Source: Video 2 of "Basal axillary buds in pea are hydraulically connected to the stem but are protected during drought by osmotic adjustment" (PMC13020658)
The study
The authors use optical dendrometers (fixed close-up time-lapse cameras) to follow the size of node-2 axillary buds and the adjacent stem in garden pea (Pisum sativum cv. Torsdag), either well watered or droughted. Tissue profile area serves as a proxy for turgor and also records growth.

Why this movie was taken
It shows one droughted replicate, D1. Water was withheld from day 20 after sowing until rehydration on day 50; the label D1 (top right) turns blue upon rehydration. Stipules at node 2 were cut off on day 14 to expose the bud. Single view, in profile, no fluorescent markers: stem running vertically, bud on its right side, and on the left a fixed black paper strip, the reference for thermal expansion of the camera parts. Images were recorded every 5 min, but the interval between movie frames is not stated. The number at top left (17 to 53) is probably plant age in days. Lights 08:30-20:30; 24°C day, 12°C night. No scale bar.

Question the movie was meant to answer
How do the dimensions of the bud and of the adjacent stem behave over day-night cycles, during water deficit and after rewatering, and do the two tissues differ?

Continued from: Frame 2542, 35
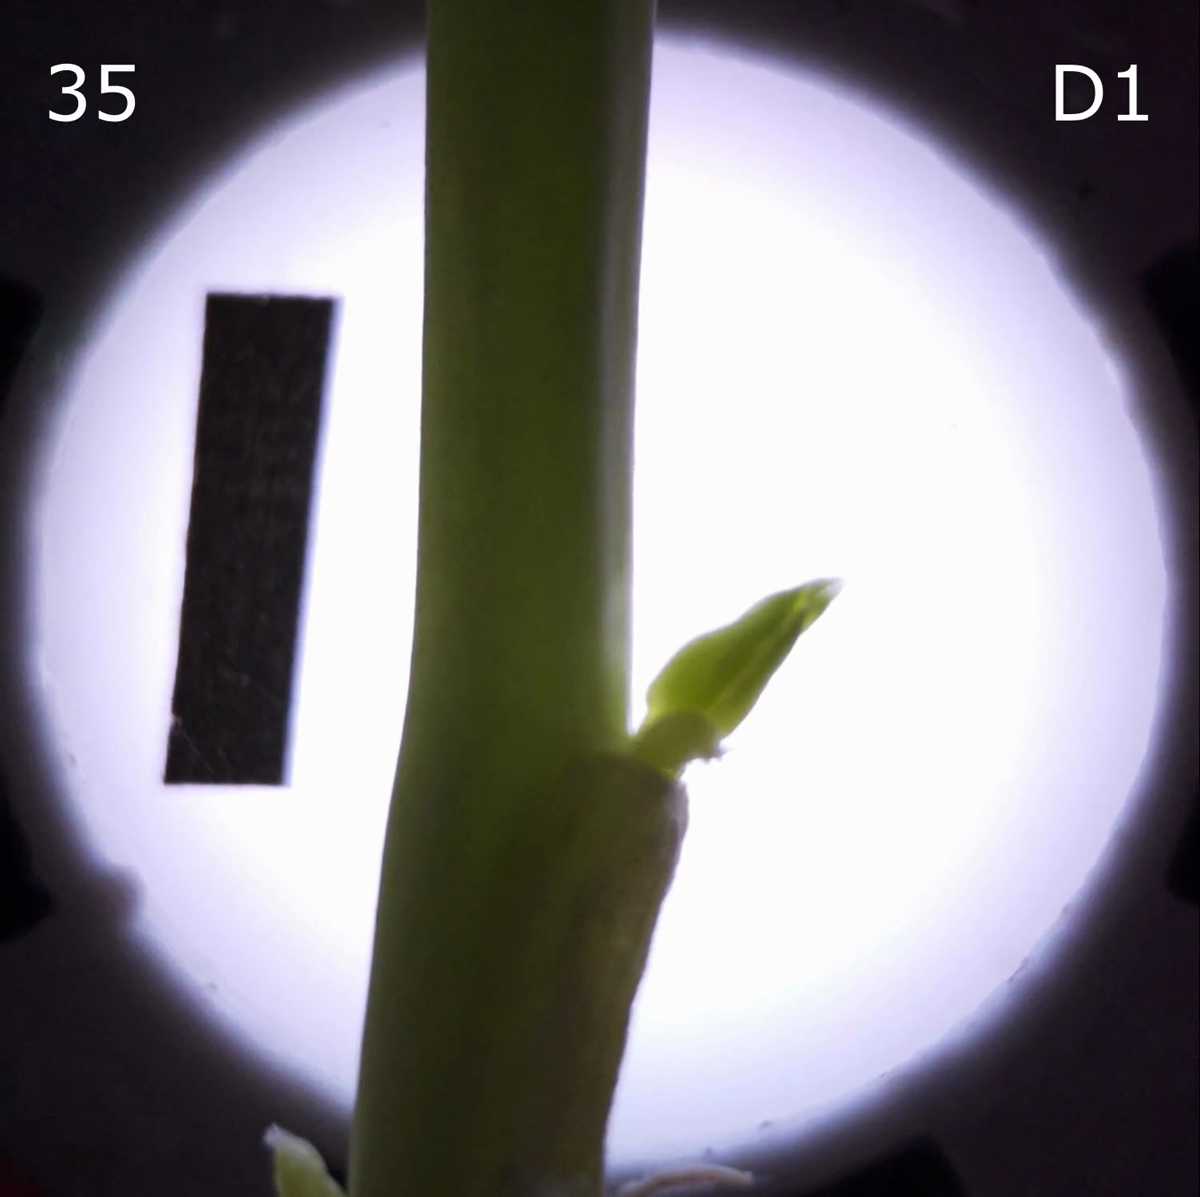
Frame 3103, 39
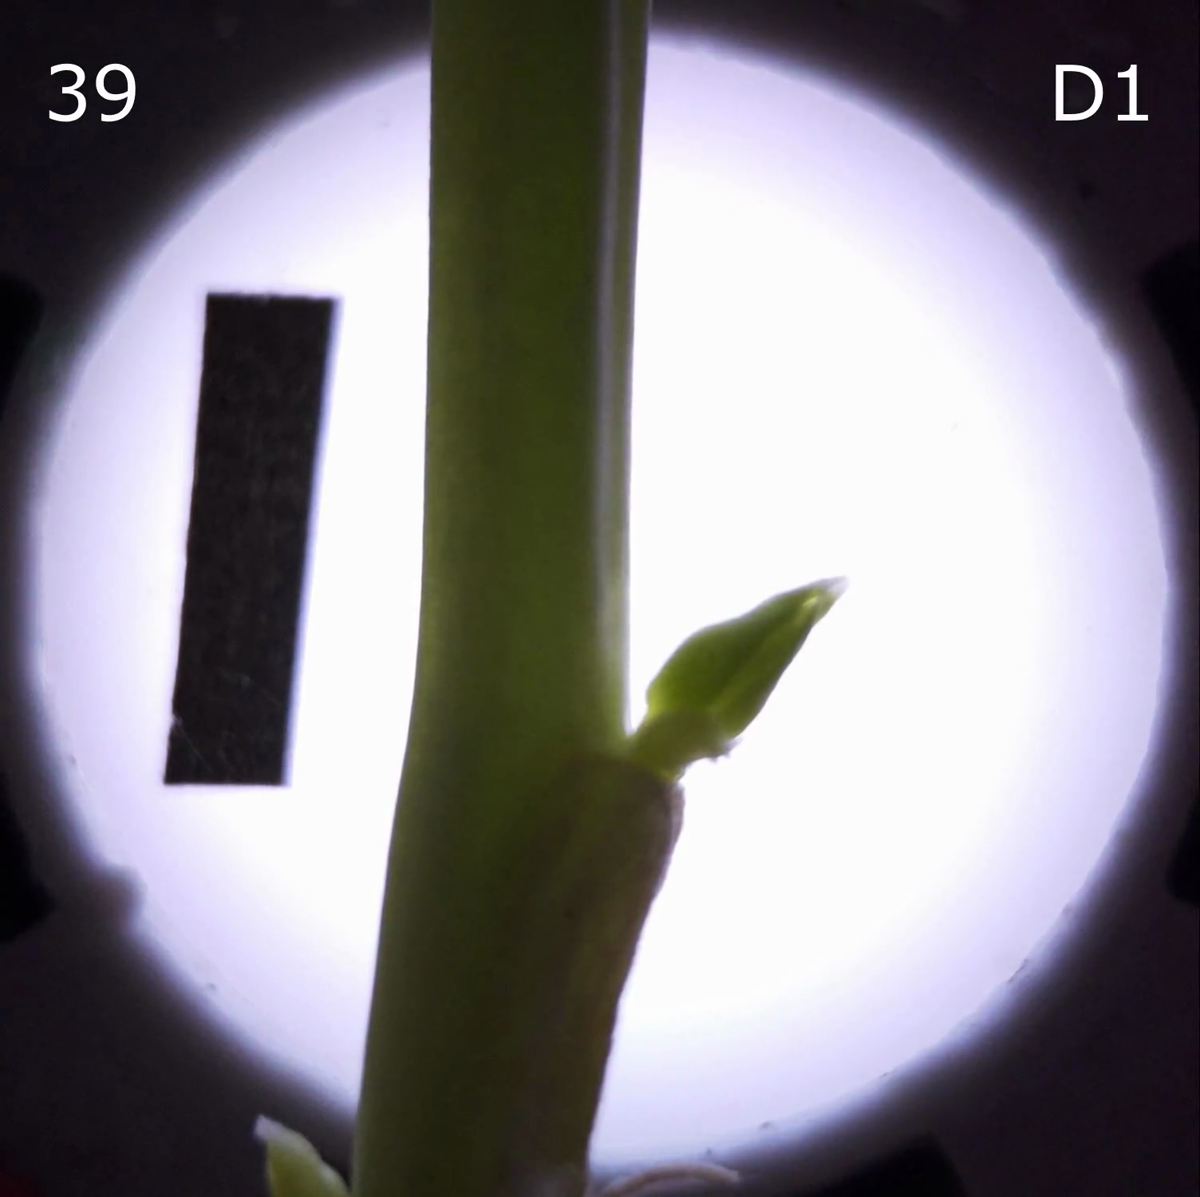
The stem now gives up water every day while the node-2 bud grows broader, the first clear difference between the two tissues. The stem narrows through each day and refills each night, and the daytime loss deepens from about 1.5% on day 36 to nearly 4% on day 39. Its fullest width before dawn also falls slightly, by about 2% in all, so recovery is becoming incomplete. The current frame, about 4% below day 35, catches a daily low. Xylem tension rising by day as soil water runs out probably draws water from elastic living cells, and most of it still returns at night. Below the node, the drying remnant probably adds to the narrowing.

The bud lengthens by only about 1-2%, but its profile area grows by roughly 11%, mostly around days 37-38, as its middle widens by about a fifth. The thickening leaves also look darker, probably through greening or denser tissue. This gain persists, so the bud apparently keeps enough turgor to expand at a time when the stem is losing volume. Little water loss from the wrapped leaves, solute accumulation or a weak hydraulic link to the stem could each protect it, but these frames cannot distinguish them. The lower shoot also extends slightly.

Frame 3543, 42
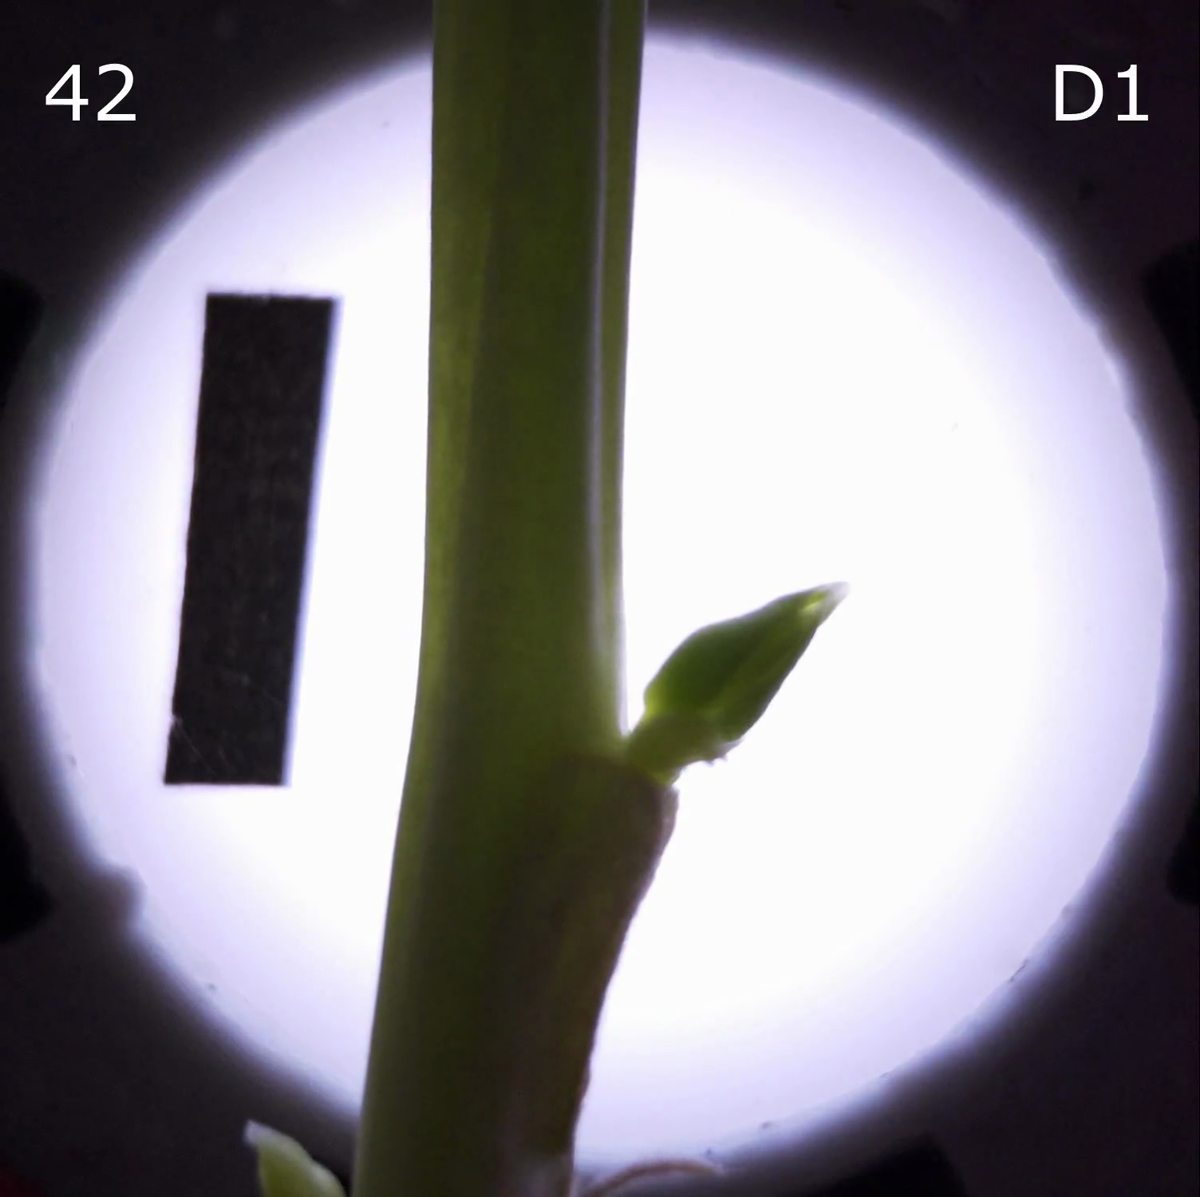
The stem's daily water loss is now large and no longer fully made good, while the node-2 bud completes a spell of broadening. The stem narrows by about 3-4% each day and regains most of it by dawn, fully on the night to day 41 but not on the next. Its pre-dawn width is about 4% lower on day 42 than on day 39, and the day-42 low is some 4-5% below that of day 39 just above the node. Most likely, transpiration draws on elastic living stem cells by day, and drying soil limits their refilling at night. A lengthwise band now stands out on the stem, perhaps from cortex sinking between firmer ribs.

The bud's length and tip stay put, but its profile area rises by a further 5-6% and its middle widens by nearly a tenth, so slow lateral expansion of its folded leaves continues until about day 42. It begins to sag by one or two degrees at the daily lows as its base follows the retreating flank. The lower shoot also stays firm. Buffering by solutes, low water loss or weak hydraulic coupling all remain possible reasons why the bud can gain volume beside a shrinking stem.

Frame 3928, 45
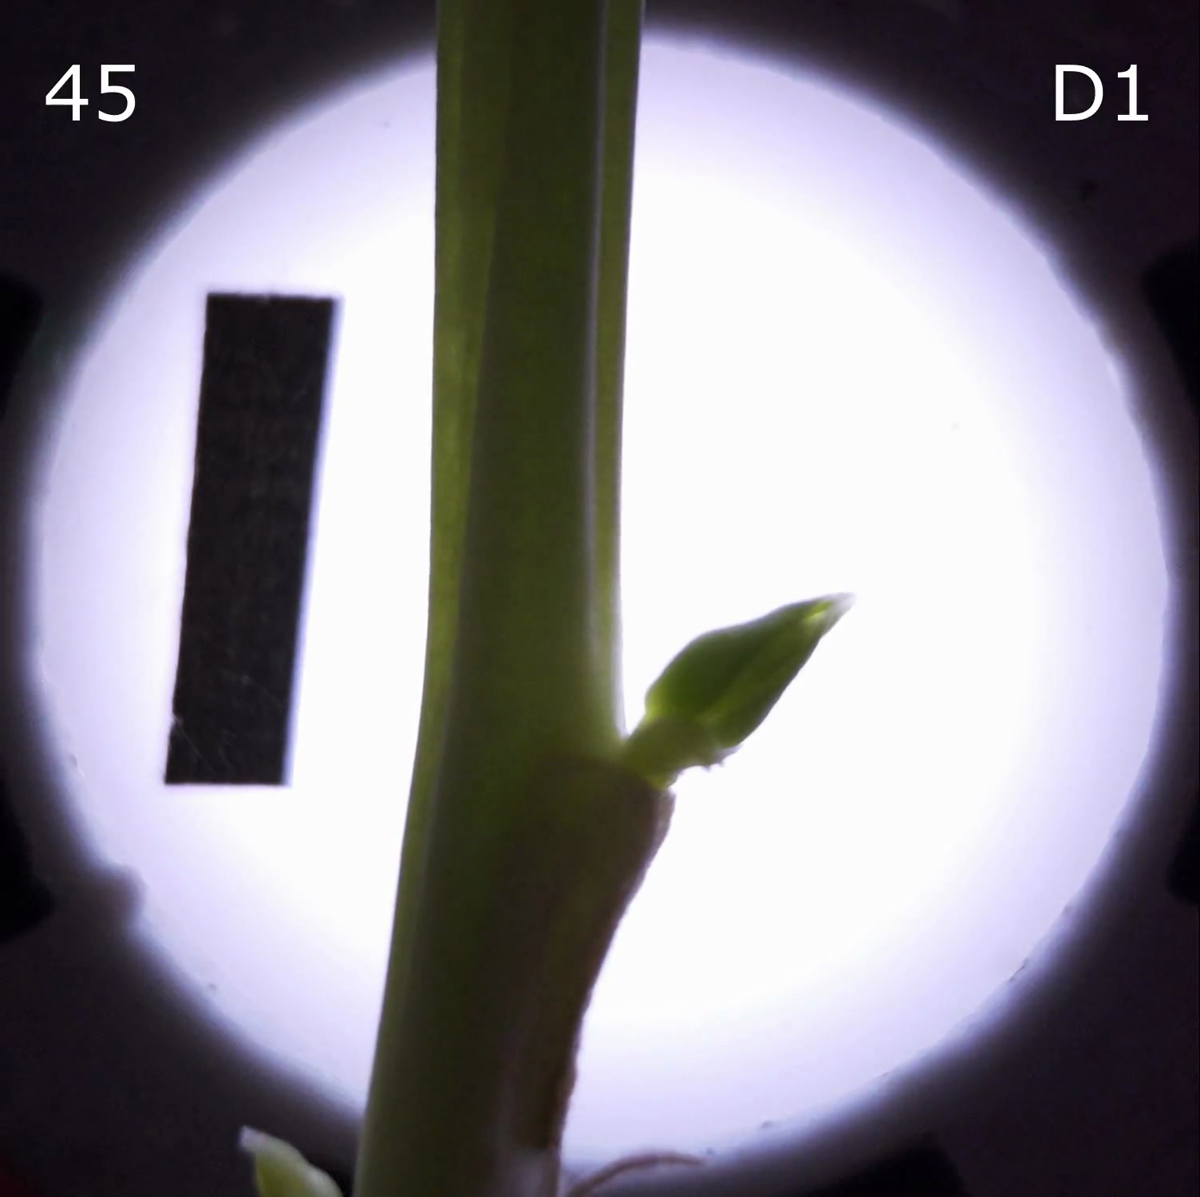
The stem's water deficit is deepening, with each daily recovery leaving it thinner than the last. It refills slightly around day 43, then narrows in steps with only small rebounds, ending roughly 4% thinner above the node than on day 42 while the reference strip holds still. Its lengthwise ribs soften at the fuller points and stand out most at the current minimum. That supports the idea that cortical cells between stiffer strands lose volume as xylem tension rises and then partly rehydrate, although drying soil no longer lets them fully recover. The remnant below also draws in, adding to narrowing there.

The bud keeps its length within error and stays smooth, so stem and bud diverge further. Its tip does sink slightly, by a couple of degrees, and the lower shoot also tips outward. This could be early softening at the bud's base, or simply the shrinking stem shifting the bud's attachment; wilting is not yet shown. Growth appears stalled.

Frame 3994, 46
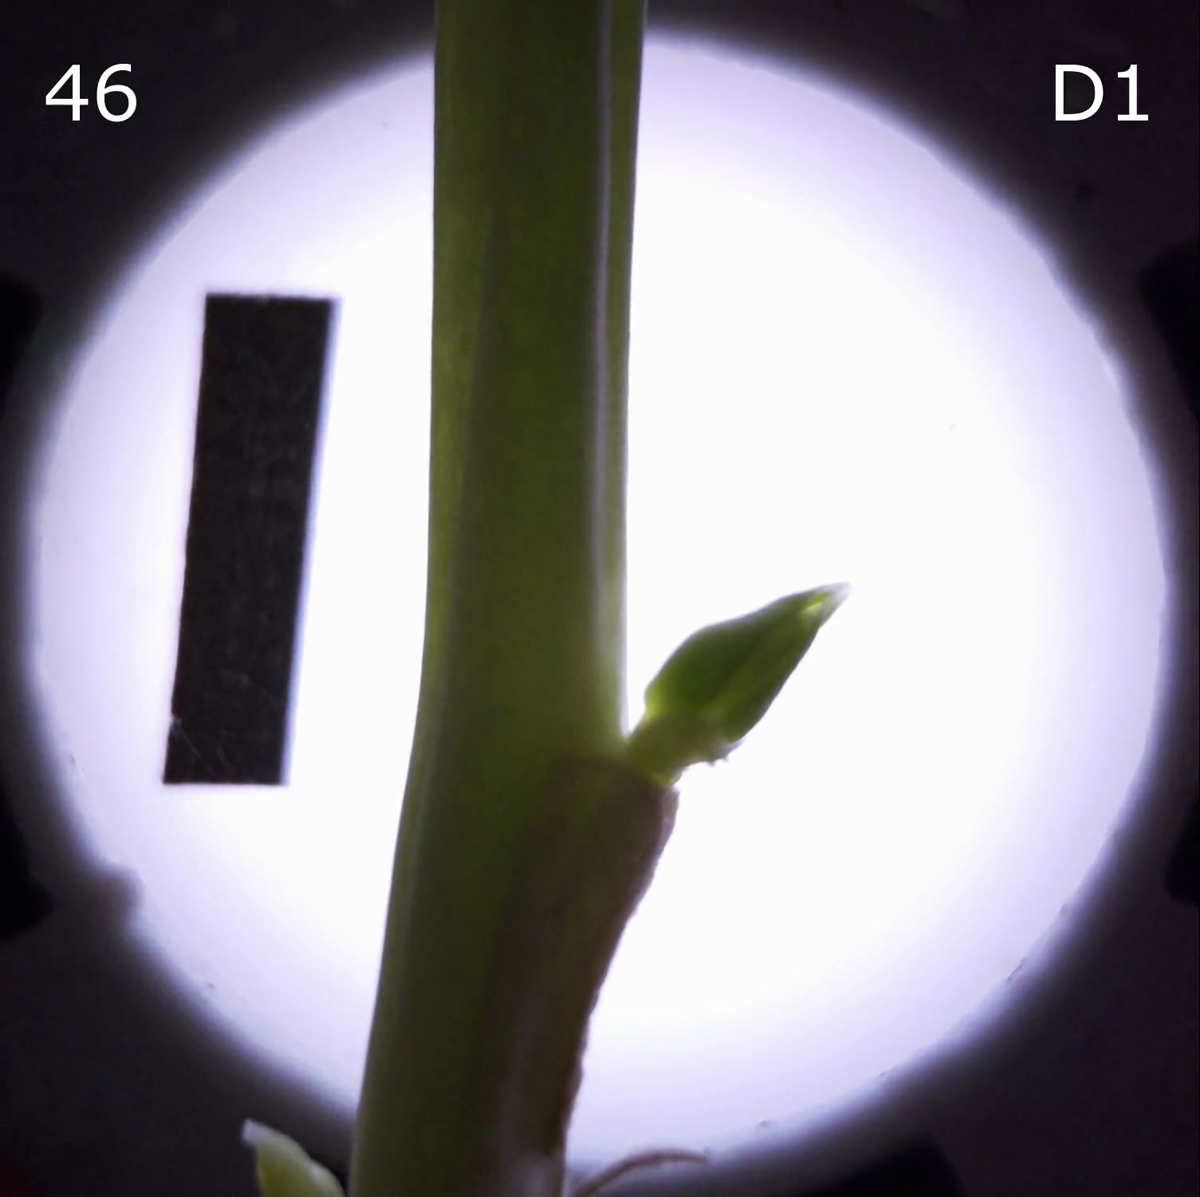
The stem is rehydrating from its day-45 low, so much of that deficit was reversible and its living cells still have enough membrane and wall integrity to refill. Just above the node it widens by about 2-4%, back to roughly its day-42 width, and the lengthwise ribs soften. Refilling starts abruptly in mid-afternoon, several hours before lights-off, pauses during the evening, and resumes towards midnight as the clock turns to 46. A start in the light suggests that stomata have already closed in response to drought, so xylem tension eases and the remaining soil water can reach the cortex. The cause of the evening pause is not visible.

The bud keeps its length and plump outline, its profile area rises by between one and two percent, and its tip rises by about two degrees, most of it at the moment the stem starts to refill. The lower shoot also lifts. The sinking noted on day 45 was therefore reversible: either turgor at the bud's base changes, or the swelling stem re-angles its attachment. Bud volume still seems better buffered than the stem.

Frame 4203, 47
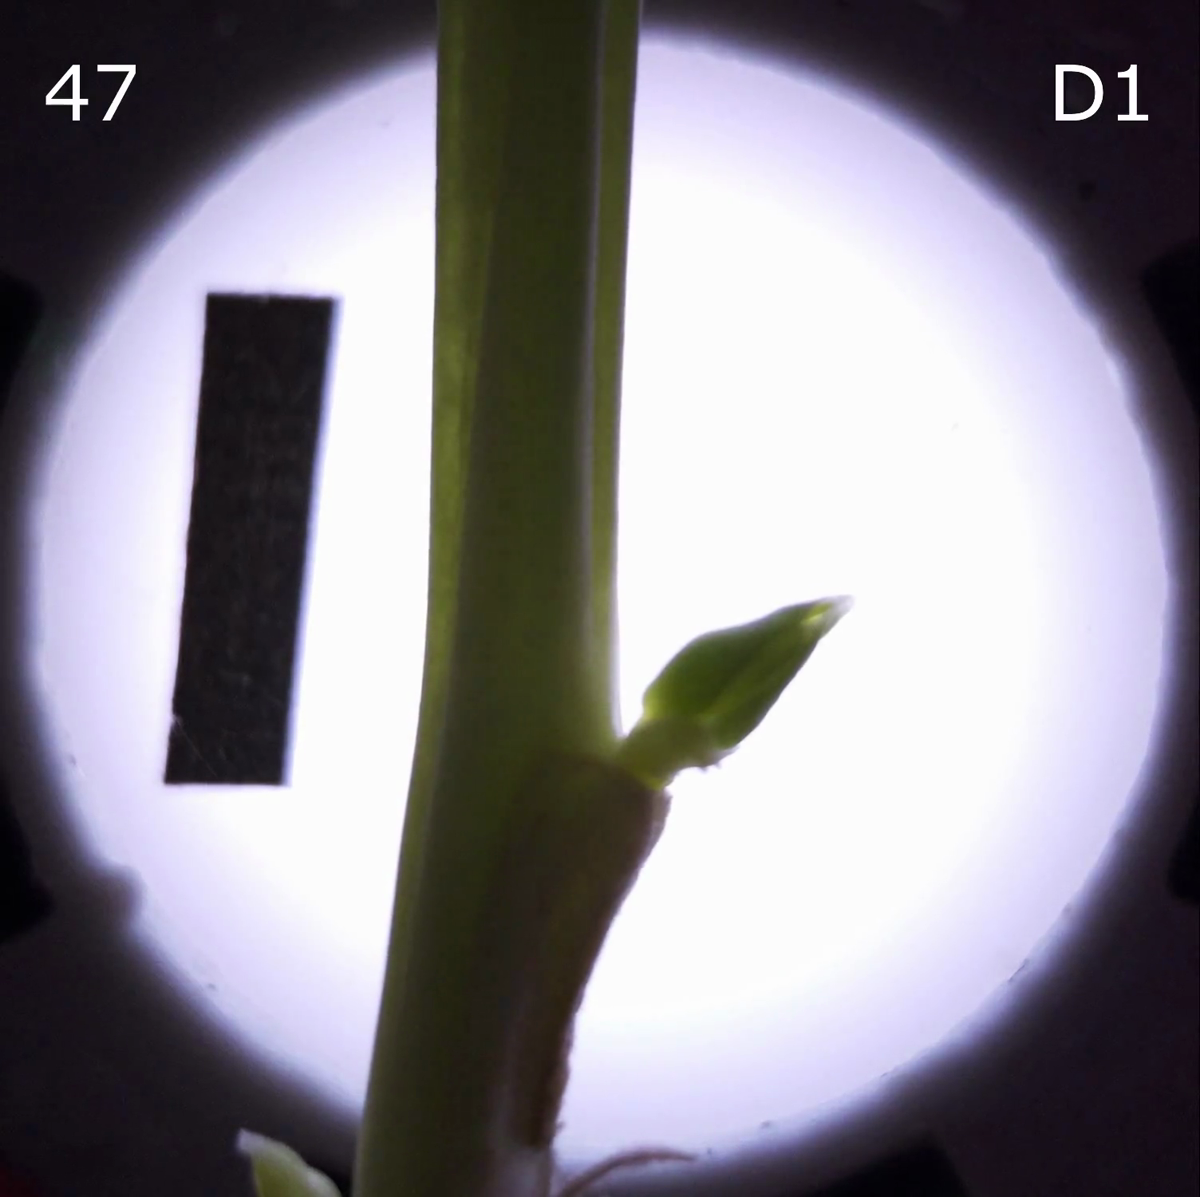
The stem runs through a full daily cycle of water recovery and loss, then loses water again. It keeps filling until about dawn on day 46, narrows by roughly 3-5% to a low in the early afternoon, begins to refill before lights-off, and fills slowly through the night to 47. It then thins again to about 3-4% below its width at the start of the interval, with both ribs standing out. The label turns near midnight, so each low falls around midday to early afternoon and the fullest state just before lights-on, matching transpiration drawing water from cortical cells faster than drying soil replaces it. The latest low is slightly deeper and the night's refilling about 1% short of the last, so the deficit is again growing.

The bud keeps its length and plump form. Its profile is about 1-2% smaller at each low, a far smaller swing than the stem's, and it sinks by about two degrees at each narrow phase and lifts as the stem refills. The lower shoot also tips outward. This repeated coupling suggests the stem re-angles the bud's attachment, though reversible softening at its base remains possible.

